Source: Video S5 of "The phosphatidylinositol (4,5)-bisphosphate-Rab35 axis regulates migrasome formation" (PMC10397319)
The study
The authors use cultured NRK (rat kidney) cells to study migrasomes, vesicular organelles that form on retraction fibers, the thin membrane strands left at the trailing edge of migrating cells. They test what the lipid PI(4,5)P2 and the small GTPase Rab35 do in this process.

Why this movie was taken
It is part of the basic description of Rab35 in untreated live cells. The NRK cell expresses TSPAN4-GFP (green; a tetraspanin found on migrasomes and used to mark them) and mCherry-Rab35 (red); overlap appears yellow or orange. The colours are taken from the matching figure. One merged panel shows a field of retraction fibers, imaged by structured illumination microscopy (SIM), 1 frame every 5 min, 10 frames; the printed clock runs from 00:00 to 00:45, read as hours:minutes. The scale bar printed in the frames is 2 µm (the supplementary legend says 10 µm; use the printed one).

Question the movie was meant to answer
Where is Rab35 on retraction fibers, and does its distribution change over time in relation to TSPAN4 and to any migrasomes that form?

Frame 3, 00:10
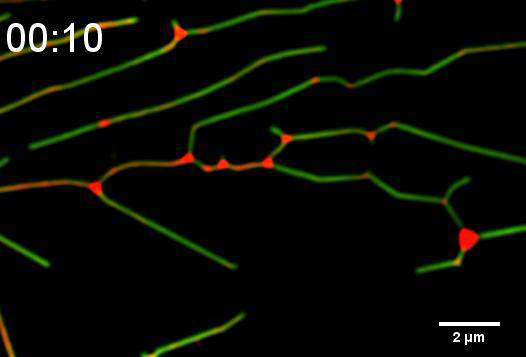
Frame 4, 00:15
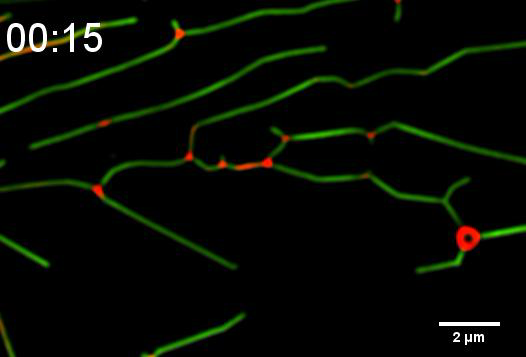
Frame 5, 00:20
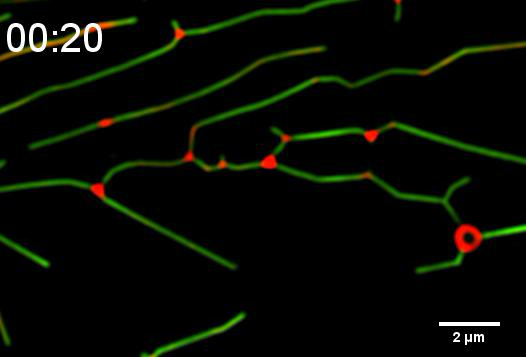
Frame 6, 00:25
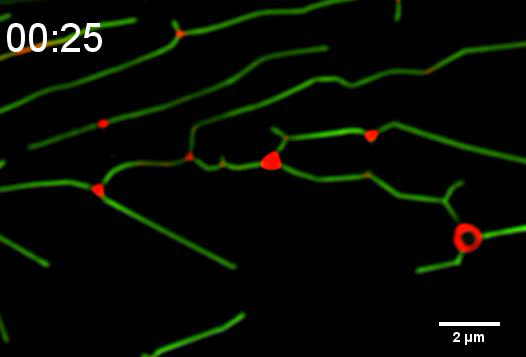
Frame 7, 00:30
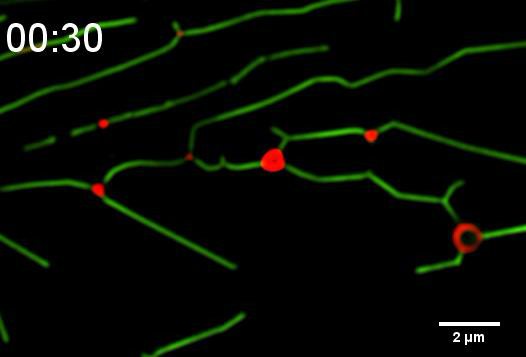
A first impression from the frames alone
Swelling and rounding occur in membrane that looks poor in the migrasome marker TSPAN4. Seen: TSPAN4 is bright on the fibers entering each body but not visibly enriched in the body through triangle, rounding and lumen opening. It appears only weakly at the lower right vesicle from frame 8 and stays below the exit fiber. Established: TSPAN4-rich domains are thought to support migrasome growth and stability, and TSPAN4-poor initial swellings followed by recruitment are reported. Inference: the early Rab35 domain may exclude TSPAN4, or TSPAN4 may enter slowly through the necks. The first vesicle keeps its size for at least 20 minutes without obvious enrichment, so another component may stabilize it.

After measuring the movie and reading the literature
Migrasomes swell before marker protein TSPAN4 arrives
In this movie the junctions of cell-trail fibers swell into Rab35-rich vesicles that show much less of the marker TSPAN4 than the fibers around them, and in two of the four bodies measured TSPAN4 clearly starts to build up later, an order of events that the same paper and an earlier one already describe.

First, what is missing: raw channels and a membrane dye. TSPAN4 per unit membrane cannot be measured here, and the mechanism is untested. Also against a simple story, TSPAN4 clearly recovers in only 2 of 4 bodies in this movie and 1 of 4 measured in Video S1, and the one body in Video S2 is not depleted.

What is seen is nevertheless what the first reader described. Retraction-fiber junctions in one NRK cell swell into Rab35-rich bodies, and in 4 of 4 measured the TSPAN4 signal drops below the attached fibers. The lower right junction goes from 0.70 to 0.16 as its lumen opens, the centre to 0.12, the left fork to 0.08, a small fourth body to 0.19. The lower right then reaches 0.33 and the small body 0.41; the centre barely moves and the left fork does not.

The merged movie exaggerates. Young bodies are partly saturated in red and green ripples there. But saturated fiber pixels keep green 66 against 21 in the saturated junction, and the left fork stays at 6-11 after saturation ends. The paper's separate TSPAN4 panel of the central junction is darker in the body than in the fibers. In S1, with the fluorophores swapped, 4 of 4 PH-rich bodies sit below fiber level for much of their growth, two of them at about 0.2-0.45; one climbs from 0.52 to 1.03. An earlier measure of mine had hidden this depth.

The explanation is established. The source says PI(4,5)P2 and PIP5K1A precede TSPAN4 and plots TSPAN4 rising last, plateauing near 100-130 minutes. Dharan and colleagues, using a membrane dye in NRK TSPAN4-GFP cells, reported swellings largely devoid of TSPAN4, followed by recruitment, and tubes richer in TSPAN4 than swellings. Mature migrasomes with both Rab35 and TSPAN4 rings appear in Figs. 2c, S4 and S6.

Exclusion by the Rab35 domain is not shown. Rab35-rich fibers keep their TSPAN4, the PIP5K1A-rich S2 body is not depleted, and two S5 bodies lose Rab35 signal with little or no recovery. Dilution, curvature sorting, slow neck entry and optical geometry remain possible.

The idea that something else stabilizes the vesicle is untested. The lower right vesicle holds 0.9-1.1 µm for 25 minutes while its TSPAN4 doubles; some S1 bodies persist with low TSPAN4 up to 90 minutes.

Left as new is a detail: an open lumen at under 0.2 of fiber TSPAN4 in 2 of 4 bodies, and a possible handover in 1 of 4.

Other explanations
1. Exclusion of TSPAN4 by the Rab35/PIP2 domain (about 15-20% as a contributor). For: body green falls as red rises; in S1, 3 bodies that stay PH-bright stay TSPAN4-poor for up to 90 min, while a vesicle that loses PH has a clear ring. Against: Rab35-rich straight fibers keep green at about 66-90; the PIP5K1A-rich S2 body has TSPAN4 near fiber level; the S1 body that recovers keeps most of its PH (g 164 to 118); left fork and centre lose red (255 to 168 and 152) with little or no green recovery; mature migrasomes carry both Rab35 and TSPAN4.

2. Dilution or curvature sorting: new vesicle membrane arrives poor in TSPAN4, or TSPAN4 prefers thin tubes (about 50% as a contributor, inferred). For: in tubes pulled from giant plasma membrane vesicles the constricted tube is TSPAN4-enriched and swellings dye-enriched; total green at lower right stays about 21-26k while the body grows (f1-f7). Not separable from slow neck entry at 5 min sampling.

3. Geometry or optical section: a sub-resolution tube packs its circumference into few pixels, so a vesicle looks dimmer at equal density. Likely contributes and could explain ratios around 0.5. Against as sole cause: the Rab35 ring is bright in the same geometry; S5 ratio doubles (0.16 to 0.33) and one S1 ratio reaches 1.0 without shrinkage.

4. Saturation or compression (under 10% as sole cause; probably deepens the hole). See the saturated-fiber, unsaturated-frame, Fig. 2d and swapped-colour checks.

5. Another component stabilizes the vesicle without TSPAN4 (about 10%). In S5 TSPAN4 was already rising during the stable period. However, the S1 PH-bright bodies that persist at low TSPAN4 up to 90 min leave this open.

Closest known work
PMC9950420 (Dharan 2023, opened), nearest: NRK TSPAN4-GFP with FM4-64. First-stage swellings 'largely devoid of tetraspanin 4', then recruitment; 252 migrasomes, almost 80% follow this; tubes enriched over swellings in the biomimetic system. Same: cell line, TSPAN4-poor swelling, late recruitment. Differs: no Rab35; live-cell TSPAN4 is described as homogeneous along the fiber at the start, not as below fiber level; initial swellings are small puncta, and those staying low in TSPAN4 shrink.

PMC10397319 (source, opened): TSPAN4 after PH, PIP5K1A and integrin.

PMC11900186 (Zucker 2025, passages opened): tension-driven bulging at three-way junctions before TSPAN enrichment.

PMC12408842 (review, passages opened): PIP5K1A-Rab35-integrin phase, then tetraspanin-driven expansion.

PMC7617726 and PMC10120322 appeared in searches; not opened.

Left as new: only the detail that bodies up to about 0.8-0.9 µm with an open lumen still read below 0.2 of fiber TSPAN4 while Rab35-rich.

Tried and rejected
Pure clipping artefact: rejected as sole cause. My first reading that deep depletion is absent from the other movies was WRONG: it came from an upper-biased percentile measure; the angular-median rerun in a check finds 0.2-0.45 in two S1 bodies. A Rab35-to-TSPAN4 handover as a rule: rejected, 1 of 4 in S5. Failed measurements: lower-right fiber values f9-f10 and diameters in a check (redone); second S1 site in a check (redone); the PH-losing S1 vesicle could not be tracked. S1 site (340,420) includes one unusually bright neighbouring fiber, so its ratio is a lower bound. A check values at S1 f1-f3 for two sites lie on cell body or spots and were ignored. Searches found no paper showing Rab35-driven TSPAN4 exclusion.

